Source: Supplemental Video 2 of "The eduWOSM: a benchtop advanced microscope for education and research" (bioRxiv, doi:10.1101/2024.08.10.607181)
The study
The authors describe a compact, open-source microscope for teaching and research and test it with example projects, including automated tracking of single particles in living cells.

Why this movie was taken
It is the example movie for the live-cell tracking project. A layer of living onion cells is imaged in transmitted light (white LED, 100x 1.3 NA oil objective), with no fluorescent marker and no treatment described. It is a single grey panel. Coloured lines are particle trajectories from automated tracking, drawn over the image with numbers that appear to be track labels; the colours seem only to tell tracks apart, although the paper does not say so. A macro calculates mean squared displacement along each trajectory and fits models of motion to it. The paper does not identify the particles or label any cell structures. Scale bar 50 µm. The time stamp at top left is overprinted and unreadable, and the frame interval is not stated.

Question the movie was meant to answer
How do individual particles move inside living onion cells, and can their motion be followed and measured automatically?

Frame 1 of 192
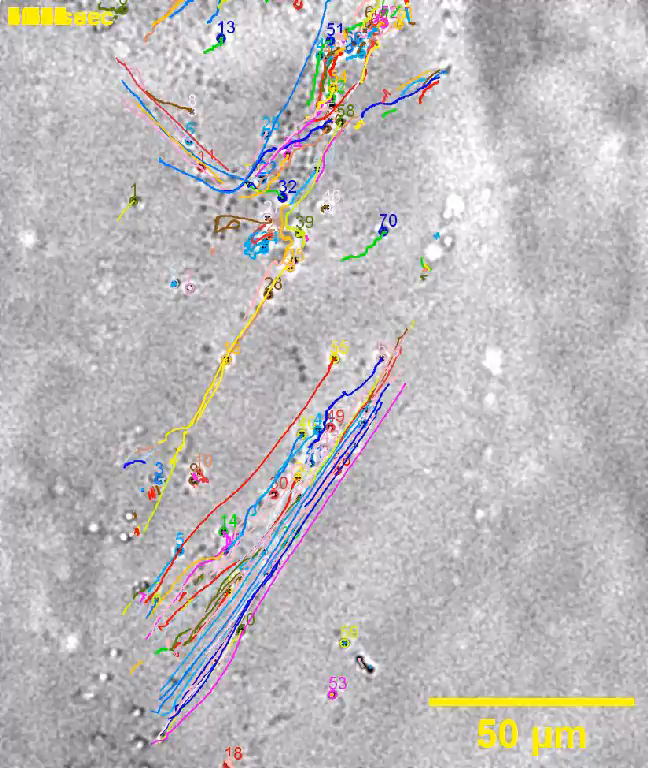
These are living onion cells, probably bulb-scale epidermis, in which a large vacuole normally presses the cytoplasm into a thin layer under the wall and into strands that cross the vacuole. In plant cells generally, myosin XI motors pull organelles along actin bundles, and the moving organelles drag the surrounding fluid with them. This streaming mixes the contents of a cell too long for diffusion to serve quickly. The small granules, visible unstained because they refract light differently from the cytosol, could be lipid bodies, mitochondria or other small organelles; transmitted light cannot tell which.

The experiment asks which particles are carried and which merely jiggle, since directed, diffusive and confined motion give different mean squared displacement curves. Long tracks are already drawn in this first frame, so they probably summarise the whole recording rather than past motion.

Read that way, the cytoplasm is actively transporting. Many granules share a nearly straight, parallel route up to about 100 µm long, as expected along bundled actin, while others follow narrow paths that bend and meet at a granule-rich junction, probably where cytoplasmic strands join. Other granules leave only compact tangles, suggesting tethering or caged diffusion away from active tracks. Actin and motors are unlabelled, and direction and speed cannot be read yet.

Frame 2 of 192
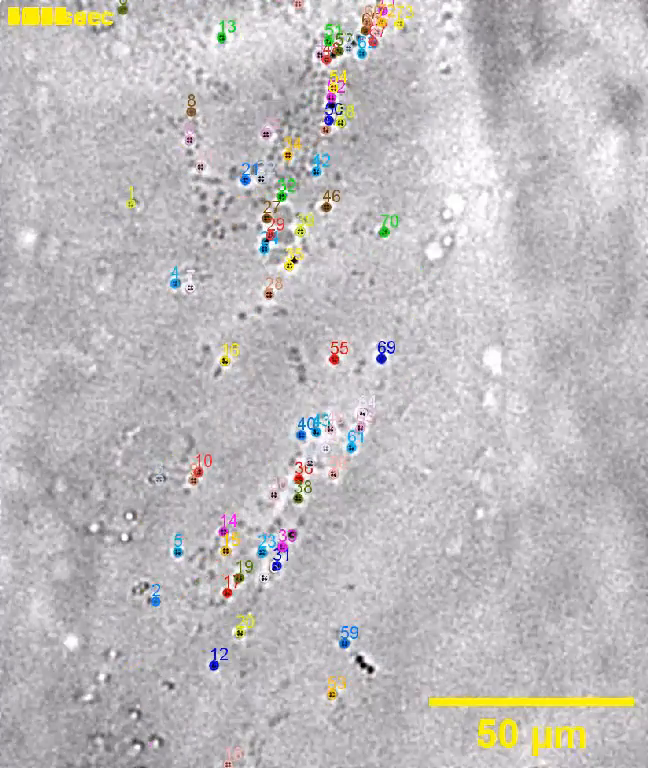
The granules barely moved over this single interval, so even the carried ones cover only a small part of their route per frame. Almost every tracked granule, including 55, 70, 59 and 53, is where it was. Granule 1 and the granule now marked 20 seem to have advanced by roughly 1 µm or less along their drawn paths, too little to separate transport from jiggling or tracking error.

With the long trajectories gone, the earlier reading that they summarised the whole recording looks much stronger: tracking now starts again from these positions.

The bare view also shows how unevenly the cell distributes its granules. Many sit in the granule-rich junction and along the straight route, while much of the surrounding area holds few. That fits cytoplasm gathered into strands or thicker ribbons beside the vacuole, though no vacuole membrane is visible. A granule's place on a route does not yet show whether a motor is pulling it.

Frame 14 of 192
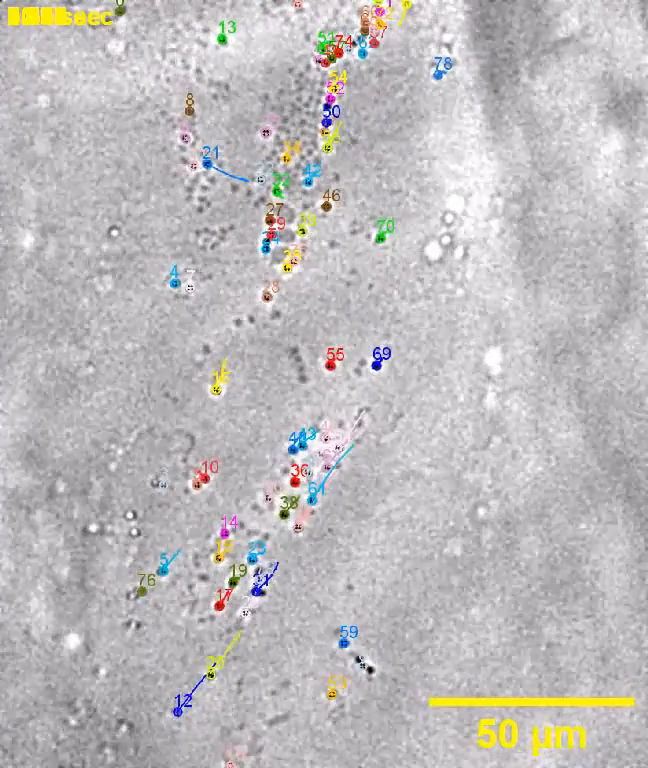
The cytoplasm is now clearly carrying granules, and on the long route the traffic runs one way. Granules 61, 12 and 20 moved about 16, 14 and 12 µm in nearly straight paths toward the same end; 12 advanced about 1 µm per frame without reversing. Diffusion would not keep so many granules on one heading, so this fits myosin XI walking along actin bundles of shared polarity, though fluid dragged by other organelles could carry some of them.

Transport is local. Granule 36, a few micrometres from 61's path, moved only about 1 µm, and 14, 59 and 53 stayed nearly still, which rules out sample drift or a uniform flow. These granules are probably off the active bundles, tethered, or in slower cytoplasm. Near the junction, granule 21 travelled about 10 µm across the main direction, probably on a separate strand. Speeds per second remain unknown without the frame interval.

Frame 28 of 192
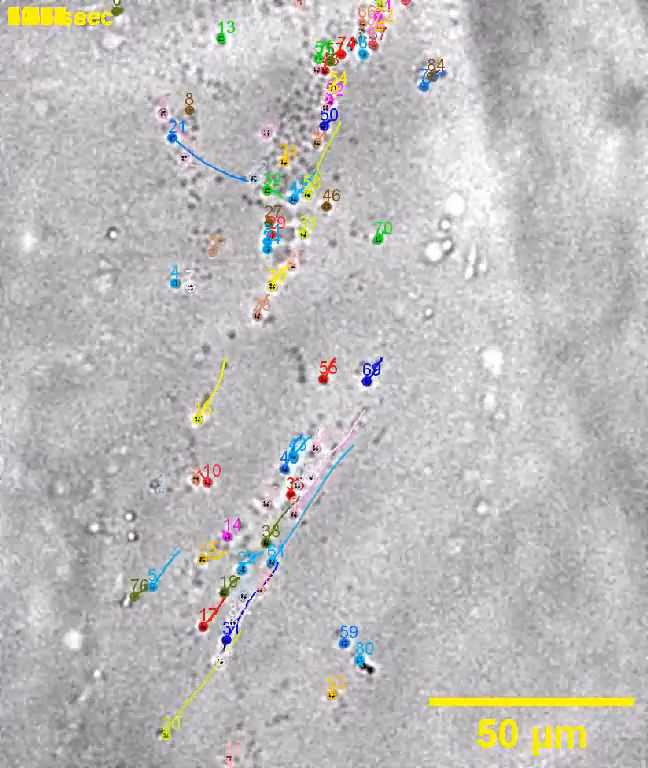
The one-way stream keeps running at a steady pace. Granules 61 and 20 each advanced about 18 µm in 14 frames, close to their earlier rate, without visible pauses or reversals. Granule 20 has passed the place where 12 was at the last note, so successive granules reuse one route, as expected for a persistent actin track. Granule 12 lost its label after frame 21, but a body kept travelling from that spot toward the image edge, now bright-centred instead of dark. Its carriage therefore did not fail; the route probably slopes out of the focal plane there, and the tracking follows dark granules.

Slower granules show that transport is graded. Granule 38, about 4 µm beside 61's path, covered about 8 µm; 36 only 3 µm. Drag that weakens away from the stream could explain this, but 17, farther out, moved 6 µm, so patchy motor engagement or other bundles probably contribute. Granules 55 and 69, nearly still before, moved 4–5 µm downstream together, suggesting a shared flow or parallel tracks.

Granule 21 slowed while following its separate curved path. Granules 14, 53 and 59 stayed nearly still.

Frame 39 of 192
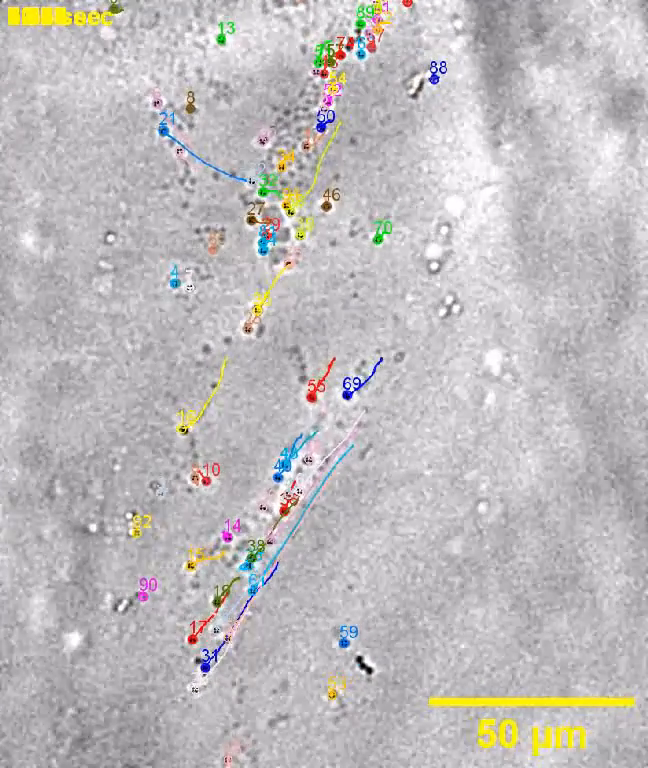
The main stream still runs the same way, but it is slow along one stretch, so it is less steady than I suggested at the last note. Granule 61 advanced only about 8 µm in 11 frames, roughly 0.7 µm per frame against 1.3 before, without reversing. Granule 31 had also managed only about 0.6–0.7 µm per frame along this same stretch in the first 20 frames, so the place itself may be slow, through weaker local flow, sparser bundles or crowding by the slow granules beside it.

Not everything slowed. Granules 55 and 69, upstream, again moved together, now 5–6 µm, faster than before, and 36 moved about 4 µm after long lagging. A cell-wide loss of motor power would have slowed these too, so speed seems to be set locally, by engagement with bundles or drag from neighbours. Beside 61, granule 23 shifted only about 1 µm, too little to call transport, while 38 came about 5 µm downstream and drew up against it.

Granules 14, 59 and 53 remained still, so these shifts are not sample drift.

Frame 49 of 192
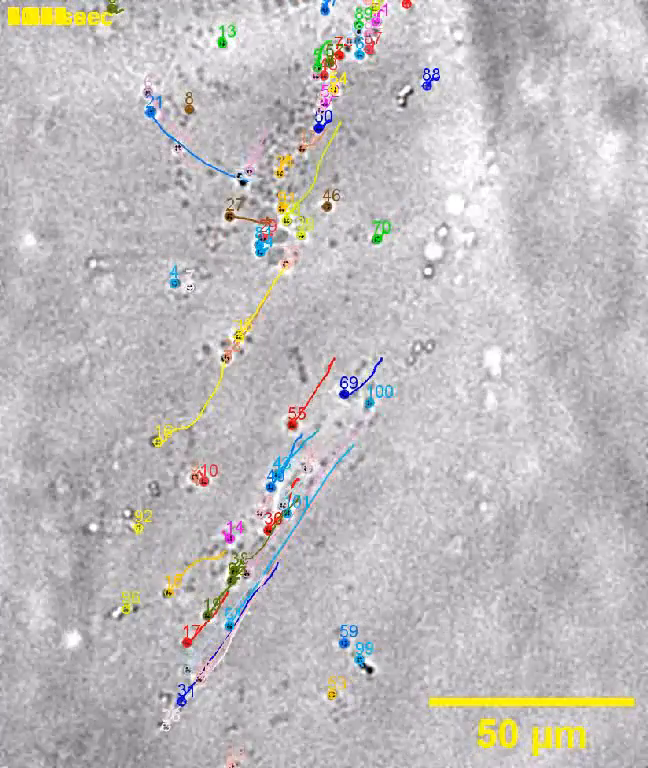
The main stream has recovered rather than fading. Granule 61 advanced about 10 µm in 10 frames, up from 0.7 to about 1 µm per frame, and 31, ahead of it, covered nearly the same distance. Granule 61 sped up most as it left the stretch where 31 had also been slow, which favours a place of weaker drive or flow over a fault in the granule itself.

Granules 55 and 69 have parted: 55 ran about 8 µm downstream while 69 moved about 1 µm. That weakens my idea of a single shared flow and fits separate tracks or individual motor attachment better. Granule 17 also slowed, while 36 sped up to about 6 µm.

The junction appears to feed a second route. Two granules moved 8–9 µm away from it, and the leader reached where 16's path began; 16 itself is turning off sideways. Meanwhile 27 left the junction in another direction, so traffic diverges there, as expected where strands or actin bundles branch.

Granule 23's label ended because 38 now touches it; since frame 40 the pair has moved about 5 µm downstream together, so a granule that was nearly parked has been picked up again.

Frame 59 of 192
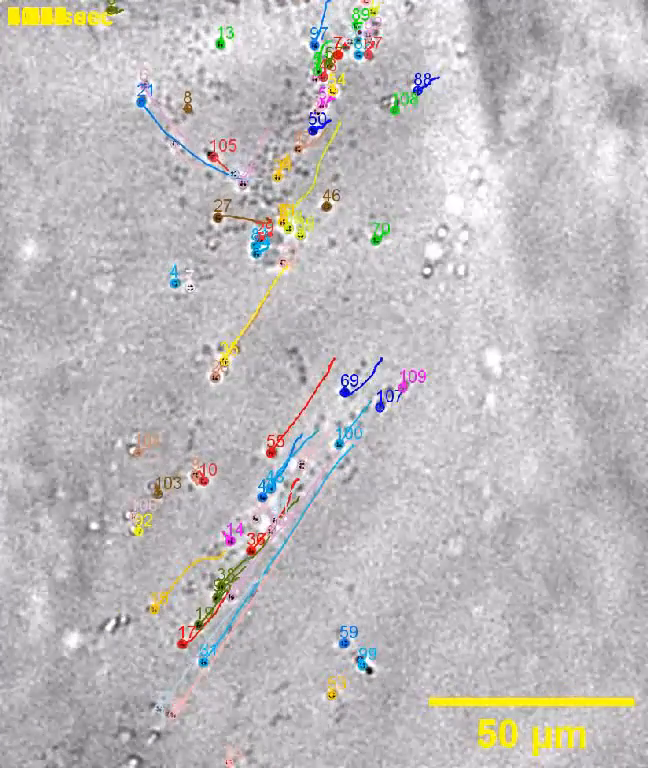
Individual granules are switching between being carried and standing still while the stream runs on around them. Granule 69, carried earlier, has now been parked for the whole interval, yet 100 passed it within about 10 µm, covering about 12 µm. Granule 17 also nearly stopped while 61, one lane over, advanced 11 µm. Probably each stalled granule lost its motor engagement or became tethered, for instance to cortical ER or the membrane. A mean squared displacement averaged over such a track would blend two modes of motion.

Supply continues from upstream: a short file of granules, now partly tracked as 107 and 109, moved roughly 10 µm toward 100's route, keeping the one-way traffic fed.

Around the junction, granules enter and leave. Granule 97 came about 9 µm toward it, while newly tracked 105 left on a path close to 21's, which supports a reusable outgoing strand. Granule 16 was probably redetected as 104, and kept drifting sideways, but only about 5 µm.

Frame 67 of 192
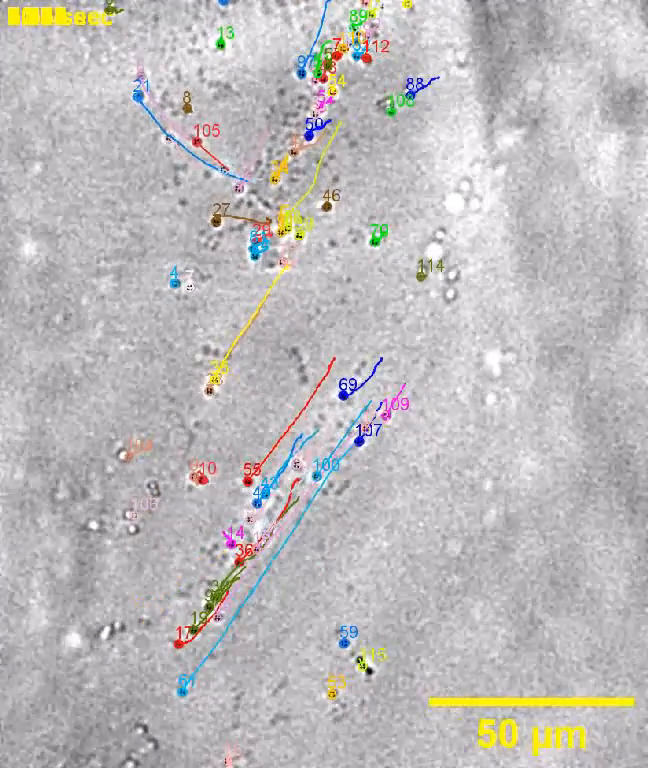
The fast lane is moving almost as one unit. Granules 61, 100, 107 and 109, spread along about 80 µm of route, each advanced 8–10 µm in 8 frames, close to 1–1.2 µm per frame. Such matched speeds suggest that the lane now has fairly uniform motor drive, or that its fluid moves together and carries them; tracking alone cannot separate these.

The slow granules beside it stay slow: 40, 43, 38 and 19 moved only about 2–3 µm, and 17 and 69 about 1 µm or less. Yet 55, beyond the fast lane and within about 6 µm of 40 and 43, ran 9 µm. Simple drag fading sideways from one stream does not predict that, so several active bundles probably run alongside tethered or weakly driven granules.

At the junction, 97 kept coming in (about 8 µm) and 105 kept leaving (about 5 µm), while 27 nearly stopped. The two leaders ahead of 61 lost their labels before the image edge, but bodies still travel there, now bright-centred, so they probably left focus while still being carried.

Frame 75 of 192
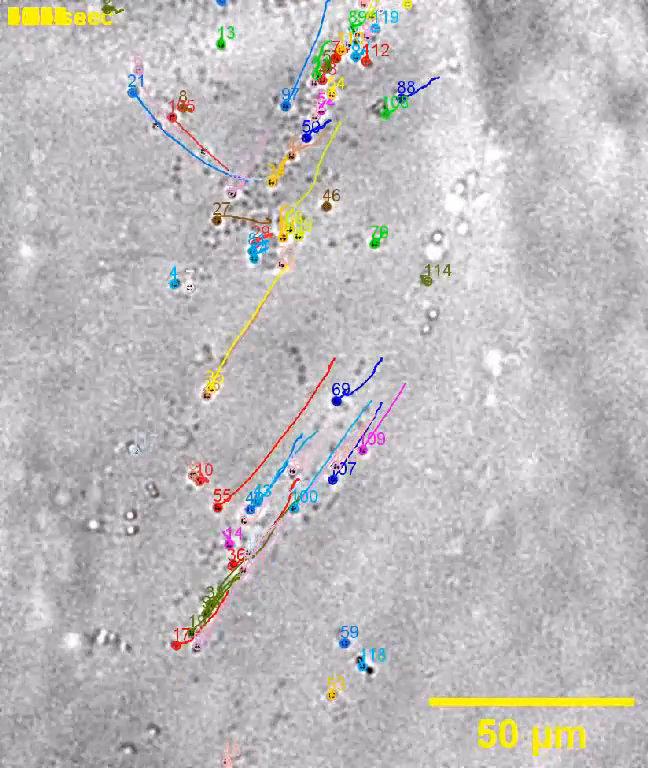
The stream keeps its direction and is now splitting more clearly into fast and near-stationary granules a few micrometres apart. Granules 100, 107, 109 and 55 each covered about 9–11 µm, near 1.2–1.4 µm per frame, and 107 closed slightly on 100, so the lane is not quite moving as one unit. A granule with a pale track ran nearly 9 µm past 19, coming within about 4 µm of it, yet 19 and 17 moved 1 µm or less. Fluid drag alone would probably carry such neighbours further, so tethering or separate motor engagement is likelier. Granule 69 crept about 2 µm, perhaps beginning to re-engage.

On the strand leaving the junction, two pale-track granules and 21 advanced about 6, 4 and 2 µm, slower the farther out they were, suggesting weaker drive toward that end. Granule 105, alongside, sped up to about 8 µm, so that slowing is confined to one path.

Granule 61 kept its pace, then lost its track short of the image edge like earlier leaders; the route may dip out of focus there.

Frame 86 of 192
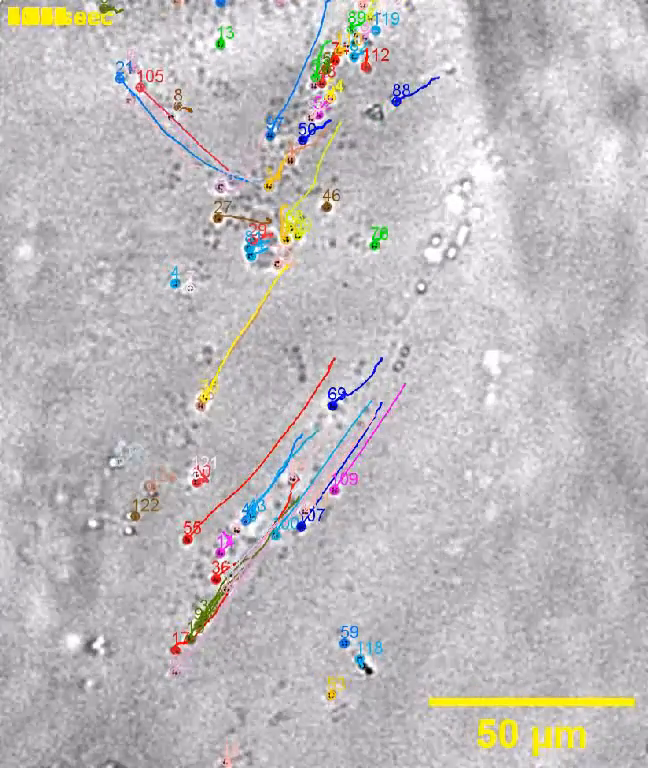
The stream keeps its one-way heading, but granules on the same route are drifting apart in speed. Granules 107 and 109 covered about 14 and 12 µm in 11 frames, while 100, just ahead, slowed to about 8 µm, so 107 roughly halved the gap. Individual motor engagement, or a local patch of slower fluid, fits better than a lane carried as one block.

The route begins farther upstream than the tracks do. Two untracked bodies there, bright-centred at frame 75, moved about 11 µm toward the start of 109's path and lost their bright centres on the way. They are therefore probably ordinary granules coming into focus, not a larger class of organelle, and the stream probably rises or sinks through the focal plane as it runs.

Slow neighbours are not all fixed. Granule 14, long nearly still, shifted about 3 µm downstream, and 36 moved over 5 µm, while 17 and 19 moved only about 1 µm as the pale-track granule went past 17.

On the outgoing strand, 21 nearly doubled its pace, to about 5 µm, and the two pale-track granules kept following at roughly 9 and 12 µm. The outward slowing persists, but drive at the far end varies with time.

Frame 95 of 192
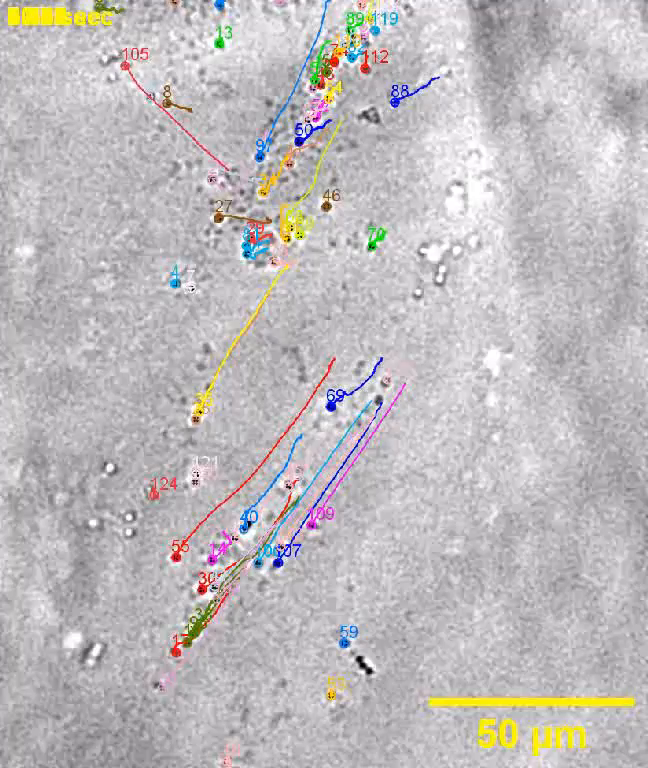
The stream keeps running one way, and the pair coming in from upstream has now joined the fast route: it advanced about 9 µm in 9 frames and reached the stretch where 107's track began. Both bodies are now as dark and compact as the other granules, which supports the reading that they only looked bright and large while out of focus. Carriage at nearly granule speed is then what one would expect. Another body upstream, still bright-centred, shifted only about 1 µm, so the parked state occurs there too.

Granules 107 and 109 kept about 1.1–1.2 µm per frame. Granule 100 recovered slightly, to about 0.9, but 107 cut its lead again from an adjacent path about 4 µm away, which supports separately driven lanes. Beyond the fast lane, 55 slowed to about 5 µm, while 17 and 19 barely moved. Granule 69 stayed parked, so its earlier creep was not lasting re-engagement.

Junction traffic continues both ways: 97 came in and 105 went out, each by about 6 µm. Granule 21's track ended, so the outgoing strand's far end can no longer be judged from it.

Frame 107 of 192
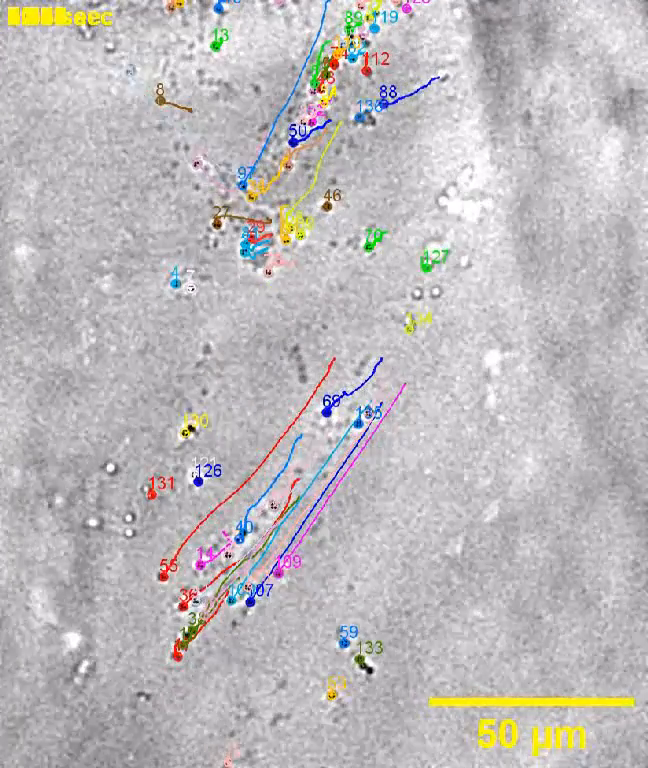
The fast lane keeps running one way, while transport weakens on other routes. Granules 109, 107 and 100 covered about 14, 12 and 11 µm in 12 frames. The farther downstream, the slower: 109 gained on 107, but 107 gained only about 1 µm on 100. Granules 107 and 100 are now in the stretch where 31 and 61 had slowed, so weaker motor drive or slower fluid there could explain this; so could differences between granules.

The pair from upstream, its leader now labelled 135, followed at about 8–9 µm, below its earlier pace. Both are now ordinary dark granules, so size gives no reason for the slowing; drive or flow probably differs at this entry to the lane.

Beside this lane, 55 slowed progressively to about 6 µm for the interval. On the outgoing junction strand, 105 crept only about 2 µm before its track ended, while 97 still came in, about 8 µm. Carriage therefore seems to be failing locally, through lost motor engagement or weakening local flow, not through a cell-wide energy shortage.

Granules 17, 53 and 59 stayed nearly still, excluding drift.

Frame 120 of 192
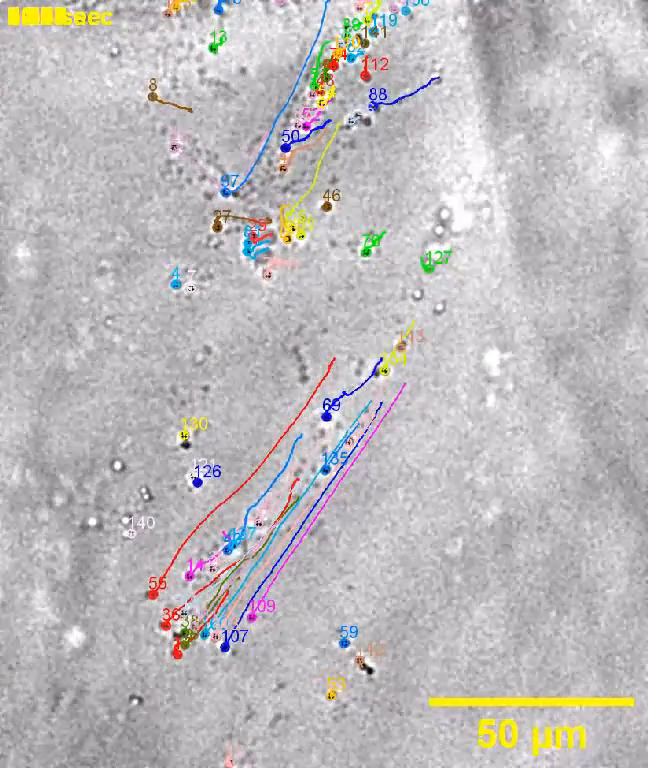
The cell still feeds and runs the one-way stream, but neighbouring granules respond to it very differently. Granules 109 and 107 each advanced about 12–13 µm in 13 frames and kept their spacing, while 100 covered about 10–11 µm, so 107 made up its last 2 µm and drew level on a path about 6 µm aside. Granule 107 sped up as it went farther downstream, so distance along the route does not set speed in any simple way.

Upstream, 135 and its close neighbour, the pair that came into focus together, began about 3 µm apart but covered about 14 and 8 µm. Uniform flow would not separate them like this; different motor engagement or neighbouring lanes of different speed probably did. Farther upstream, 134 brought new traffic about 12 µm along, to where 69's track began.

Granule 97 slowed to about 5 µm and veered sideways at the junction, while a pale-track granule left it by about 6–7 µm, so traffic there is probably being redirected among branching strands. Granules 55 and 36 still advanced about 5–6 µm, but 17, 53 and 59 stayed nearly still.

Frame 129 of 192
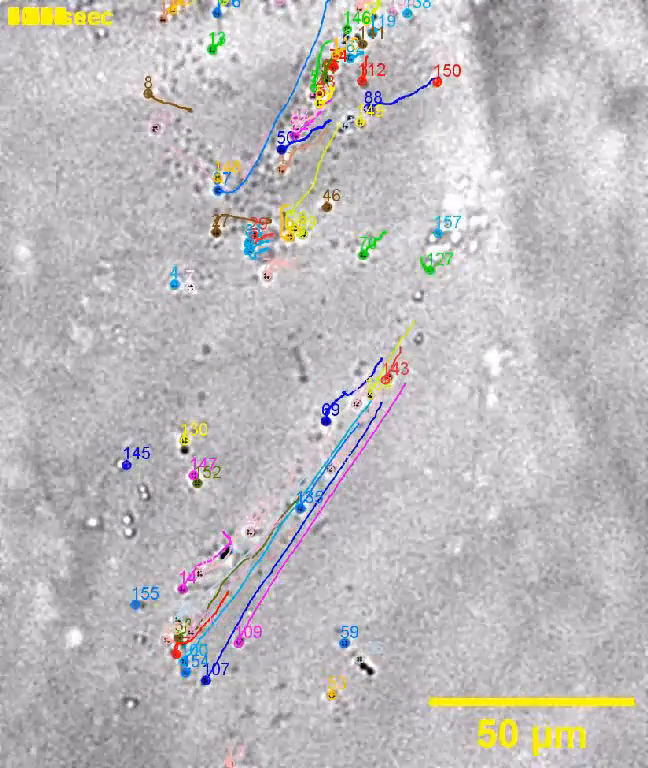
The stream still runs one way, but its granules keep changing speed independently. Granule 135 covered about 11 µm in 9 frames, while 107 covered about 9 µm and 109, just behind it, only about 7 µm. The even spacing of 107 and 109 at the last note has therefore opened by about 2 µm. Fluctuating motor engagement or neighbouring flow lanes would do this; one uniform flow would not. Supply continues upstream, where 143 moved about 9 µm and closed on 134.

Along the lane's slower side, 14 and two pale-track granules each drifted about 3–4 µm, yet 40 moved about 1 µm or less until its label ended, when it and its neighbour 137 touched and became one dark pair. Granule 14, once nearly immobile, is now being carried weakly, so its stillness was not permanent anchoring.

At the junction, 97 slowed further, to about 2 µm, while its heading turned toward the outgoing side, where the pale-track granule moved about 6 µm. Granule 97 is probably changing bundles or waiting between them. Granules 69, 53 and 59 stayed essentially still.

